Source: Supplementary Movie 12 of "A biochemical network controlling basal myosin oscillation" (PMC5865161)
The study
The authors examine how non-muscle myosin II is regulated at the basal side of the follicle cells, the epithelium around the Drosophila egg chamber, using live imaging, genetics, modelling and optogenetics in dissected, cultured egg chambers.

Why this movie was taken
It is the optogenetic test for MBS, the regulatory subunit of myosin light-chain phosphatase. The follicle cells express LARIAT, a tool designed to trap GFP-tagged proteins under blue light and so disturb their localization and function. They carry MBS-GFP (green) and MyoII-mCherry (red, tagged myosin regulatory light chain). A 488 nm laser both images the GFP and activates LARIAT throughout. The confocal plane is basal, about 1 µm beneath the basal surface. Three panels show the same field: merge (left), MBS alone in grey (middle), MyoII alone in grey (right). Frames are 30 s apart; the printed clock, in minutes, runs from 0' to 20'. Scale bar 5 µm. A separate movie shows cells without LARIAT under the same light.

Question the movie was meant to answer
During blue-light illumination of LARIAT-expressing cells, what happens to the distribution of MBS-GFP, and does the level, pattern or timing of the myosin II signal change?

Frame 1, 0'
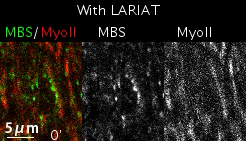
The follicle cells lay a sheet of parallel actin–myosin bundles across their basal side, against the basement membrane. From other work, these stress fibres run around the egg chamber's circumference, and in mid-oogenesis their myosin rises and falls over several minutes, squeezing the chamber so that it elongates. Rho kinase promotes assembly and contraction by phosphorylating the myosin regulatory light chain. Myosin phosphatase reverses this, with MBS directing its catalytic subunit to myosin. In the published tool, LARIAT, blue light makes CRY2 oligomerize and join CIB1-bearing multimers, while an anti-GFP nanobody captures the tagged protein. Trapping MBS-GFP should therefore keep phosphatase from its substrate and, if phosphatase normally limits myosin, let myosin accumulate.

At 0' the cells carry modest basal myosin, concentrated in a few thin, roughly parallel fibres above a diffuse, grainy pool. MBS is patchy: scattered small foci, plus a beaded row that lies along and partly overlaps one fibre, consistent with phosphatase sitting near the myosin it regulates. Other fibres carry little MBS. Because the imaging laser also activates LARIAT, some foci could already be early clusters, and one frame cannot separate these from normal MBS puncta. Nor can it show whether myosin is rising or falling.

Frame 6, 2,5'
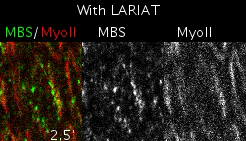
MBS is beginning to gather into more compact, brighter foci, while basal myosin shows no overall rise. The foci do not become fewer, as would happen if scattered MBS were simply being swept into a few aggregates; existing ones sharpen and others appear. Beside the beaded fibre, two neighbouring foci draw together and from about 1.5' look like one brighter spot. That is what CRY2-driven clustering of captured MBS-GFP should produce, although ordinary MBS puncta could also meet by chance or drift within the focal plane.

Trapping is clearly incomplete: the beaded MBS row stays on its fibre and now reaches further along it, overlapping its myosin-rich end. LARIAT may be clustering MBS in place while it is still bound there, so some phosphatase could still reach its substrate.

Myosin changes only locally. The main fibres persist, a patch near the field's edge strengthens over a minute or so, and grainy myosin elsewhere fades. This mixed pattern fits ordinary fibre turnover or unsynchronized cell oscillations. Any response to lost phosphatase may need more time, as phosphorylated myosin must first build up and assemble.

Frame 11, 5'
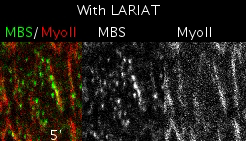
MBS is resolving into more discrete puncta, while basal myosin still shows no net gain. Between 3' and 3.5' the whole field, MBS and myosin together, slips about 1.4 µm along the fibres; this is movement of the sample, so only changes relative to neighbouring structures count as biology. The merged focus keeps its place beside the fibres through that slip but dims by about a third, while small puncta become more obvious around it. Capture is therefore probably seeding clusters at many sites rather than feeding one aggregate, though clusters could also leave the thin optical plane.

On the main fibre, the MBS beads coarsen and brighten yet stay overlapped with myosin. One compact focus persists beside this fibre from about 3', and another sharpens on the neighbouring fibre. LARIAT is therefore probably crosslinking MBS near its substrate; whether that phosphatase is still active cannot be seen.

The main myosin fibre looks more continuous by 4.5–5', but the cells' total basal myosin is unchanged. A converging pair of fibres at the field's edge is fully in view only after the slip, so its assembly cannot be claimed. Five minutes of light have changed MBS more than myosin, which fits a delay while undephosphorylated myosin accumulates, or no response yet.

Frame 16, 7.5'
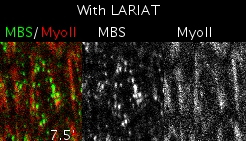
Basal myosin now begins to accumulate as LARIAT gathers MBS into brighter groups. Taken over the same stretch of epithelium, myosin above background is about a quarter higher at 7.5' than at 5', the first general rise since illumination began. The gain is uneven: a fibre that was faint and broken at 5' becomes long and continuous by 7.5', with MBS puncta alongside, and its neighbour strengthens from 6.5' before becoming more diffuse. Less dephosphorylation would favour such assembly, but a rising phase of the normal oscillation would look the same at this point.

MBS on the main fibre thickens from about 6' and by 7' is a compact, lumpy cluster towards one end. Myosin retreats with it: the fibre's opposite end fades from about 6.5', leaving a short, bright remnant beside the MBS. Contraction of the bundle, disassembly from one end or tilting out of the thin optical plane could each explain this. MBS still overlaps myosin there, so trapping has not cleanly separated phosphatase from its substrate.

The converging pair at the field's edge has largely faded by 7.5', so fibres keep turning over while the total climbs.

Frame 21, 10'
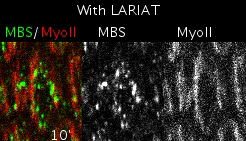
LARIAT-expressing cells are consolidating MBS into fewer, larger clusters while basal myosin keeps rising. The cluster on the MBS-rich fibre persists throughout and by 10' forms a bright rod with a second focus at its end. Scattered puncta beside a neighbouring fibre appear as one compact focus only at 10', so its stability is untested. The rod now sits largely alongside its myosin, overlapping mainly near one end. Across the field too, fewer puncta lie on the most myosin-rich ground than at the start. This suggests partial separation of phosphatase from substrate, although its activity remains unknown.

Myosin assembles most clearly in the fibre that became continuous by 7.5': it brightens steadily through the whole interval, nearly doubling at its core by 10', and extends at one end. Its neighbour also becomes more continuous, and diffuse myosin between them increases. The MBS-rich fibre's myosin re-extends from about 8.5', so its earlier retreat was not lasting disassembly. An edge fibre weakens, however. Reduced dephosphorylation could favour this broader gain, but a rising oscillation phase remains possible; whether myosin later falls will help distinguish them.

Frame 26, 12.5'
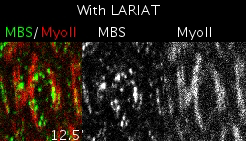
The follicle cells keep MBS in clusters while basal myosin builds up more widely, now including the fibre beside the largest cluster. The MBS rod absorbs or closes up against its end focus by 10.5' and persists to 12.5'. The focus I called untested at 10' also lasts, changing shape, so LARIAT probably holds both as stable assemblies.

Myosin beside the rod is thin until about 11.5', then broadens and brightens by 12' and stays so, mostly flanking the MBS. That is what local phosphatase trapping should allow. Myosin also thickens between the two neighbouring fibres into a connecting band, perhaps fibres merging or new filaments assembling.

The long central fibre has not fallen since strengthening, which favours sustained accumulation, though a slow or prolonged oscillation remains possible. Trapping is still uneven: at 12.5' MBS forms a streak overlapping myosin along an outer fibre, and myosin at the opposite edge of the field is weaker than at 10'.

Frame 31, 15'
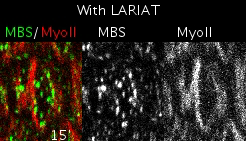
The follicle cells continue to gain basal myosin, now mainly in the central fibre, while local bundles still loosen. The central fibre holds its myosin and thickens by 14.5–15', having stayed strong for about six minutes, and total basal myosin rises by about a tenth since 12.5'. So an interval long enough for a normal pulse to have turned down brings no general fall. Myosin beside the rod, however, loses its sharp core from about 14' and spreads, and the neighbouring fibre loses one end while its connecting band remains. Local MBS clustering therefore does not guarantee lasting myosin gain; continuing fibre turnover, unsynchronized oscillation or a focal shift could explain these losses.

MBS is rearranged rather than further concentrated: the number of puncta hardly changes. The streaks along the outer fibres become broken and punctate from about 13.5', and a loose group near the end of the central fibre compacts into one focus by 14'. Clustering is probably pulling phosphatase off extended stretches of fibre, although some puncta still touch myosin. The large rod shrinks from about 14' and by 15' is a string of smaller foci, so I was wrong to call it a stable assembly; the focus beside the neighbouring fibre does persist.

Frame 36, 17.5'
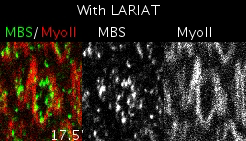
Basal myosin climbs further, to nearly twice its level at 5', as the follicle cells reorganize it into joined, curved bundles. From about 15.5–16' the central fibre's end bends toward the fibre beside the former MBS rod, and by 17.5' the two form a U. That second fibre regains its sharp core and becomes broader and brighter than before, so its loosening at 15' was temporary. The central fibre persists, though its joined half is thinner, and its connecting band loosens. Similar V-shaped junctions become clearer elsewhere. Bundles may be converging on shared anchorage sites or being drawn together by contraction, but a slightly different plane could also reveal cell-edge myosin.

The gain is not uniform: the neighbouring fibre, which had strengthened until about 11.5', is at its dimmest for some ten minutes. Myosin therefore still fluctuates locally under the general rise.

MBS puncta arrange into an arc, then a broken ring, mostly inside the U rather than on its myosin. The foci at the bend and beside the neighbouring fibre persist. This fits local phosphatase trapping, but an MBS streak reappears along an outer fibre, weakening my claim that clustering clears extended stretches.

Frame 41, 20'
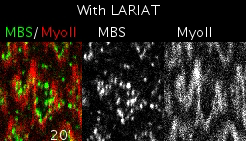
The follicle cells keep basal myosin high to the end, but still move it between bundles. The U-shaped bundle loosens: myosin at its bend thins from about 18.5', and by 20' the central fibre's joined half is a fine strand, while its other half stays bright. The neighbouring fibre meanwhile gains myosin from about 19' and curves toward the central fibre as a second loop, so local assembly continues as the first junction weakens.

MBS remains punctate. Its ring breaks into separate groups by 20', and the focus beside the neighbouring fibre spreads into several puncta from 19.5', so I overstated its stability. These puncta sit largely within the new myosin loop, although MBS still lines a V-shaped junction elsewhere.

Part of the central fibre has now stayed strong for about eleven minutes, longer than many reported oscillations. That supports phosphatase trapping prolonging myosin accumulation, probably by slowing dephosphorylation, but incompletely; the no-LARIAT comparison is needed to attribute it to trapping.

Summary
Follicle cells tension their basal side with parallel actin–myosin bundles. From other work, Rho kinase promotes myosin assembly, myosin phosphatase reverses it, and stage 9–10 cells oscillate without net myosin increase (PMC7961075). LARIAT should capture MBS-GFP in light-induced clusters, limiting phosphatase access to myosin. At 0', myosin occupies a few thin fibres, and MBS forms faint puncta plus a beaded row along one fibre. Over the first 5', MBS sharpens into more puncta while total myosin stays level. From about 5.5–6', myosin rises: a central fibre assembles by 7.5' and strengthens through 10' as MBS groups into fewer, brighter clusters. The rise continues to about 18', reaching nearly twice the 5' level, then levels off. Individual bundles still loosen and recover, and MBS clusters keep splitting and regrouping. By 17.5–20' myosin lies in broad, curved, joined bundles, with many MBS puncta between them. Phosphatase trapping probably slows myosin disassembly without stopping its rearrangement.

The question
The movie answers it partly. MBS-GFP shifts from faint puncta and a fibre-associated row (0') to brighter, more discrete clusters (10', 15', 20'); their peak brightness climbs by about 60% by 10', then levels off. Puncta on the most myosin-rich ground drop from nearly half to about a fifth, though overlap never disappears. Basal myosin rises after a delay of about 5–6 minutes, by about 40% at 10', 70% at 15' and 85% at 20' relative to 5', with no general fall. In the companion no-LARIAT movie under the same light, MBS peaks dim slightly instead, and myosin swings every 5–6 minutes without net gain. That supports trapping, not light alone, as the cause. It remains one movie each, and the control starts with much more myosin. Single fibres here still fluctuate, so complete loss of oscillation is not shown. Illumination starts with imaging, leaving no dark baseline, and the sample slips once, at 3–3.5'.

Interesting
First, MBS initially decorates one fibre much more than its neighbours. The no-LARIAT movies also show MBS beaded along selected fibres or edges, so this is probably not a clustering artefact. Phosphatase may mark fibres at a particular assembly or disassembly stage. Confidence is moderate for the pattern, low for the meaning; track MBS, myosin and phosphorylated light chain along single fibres without LARIAT.

Second, myosin fibres become curved and joined, forming a U at 17.5' and loops and V-shaped junctions at 20'. Excess contractility may draw bundles toward shared adhesions, although cell-edge myosin or a changed focal plane could look similar, and the no-LARIAT cell also has myosin-poor slits bounded by bundles. Confidence is low; image adhesion and membrane markers in z-stacks, then cut junctions with a laser.

Third, many late MBS clusters lie inside myosin loops, yet the MBS-rich fibre's myosin fades and recovers. Clusters might deplete phosphatase nearby while retaining some activity, or myosin might assemble around them. The LARIAT movie of Flapwing, the catalytic subunit, similarly ends with puncta in a myosin-poor zone flanked by strong myosin. Confidence is low; measure cluster-centred myosin over time, compare captured GFP-tagged inactive MBS, and test recovery in darkness using a red MBS tag.

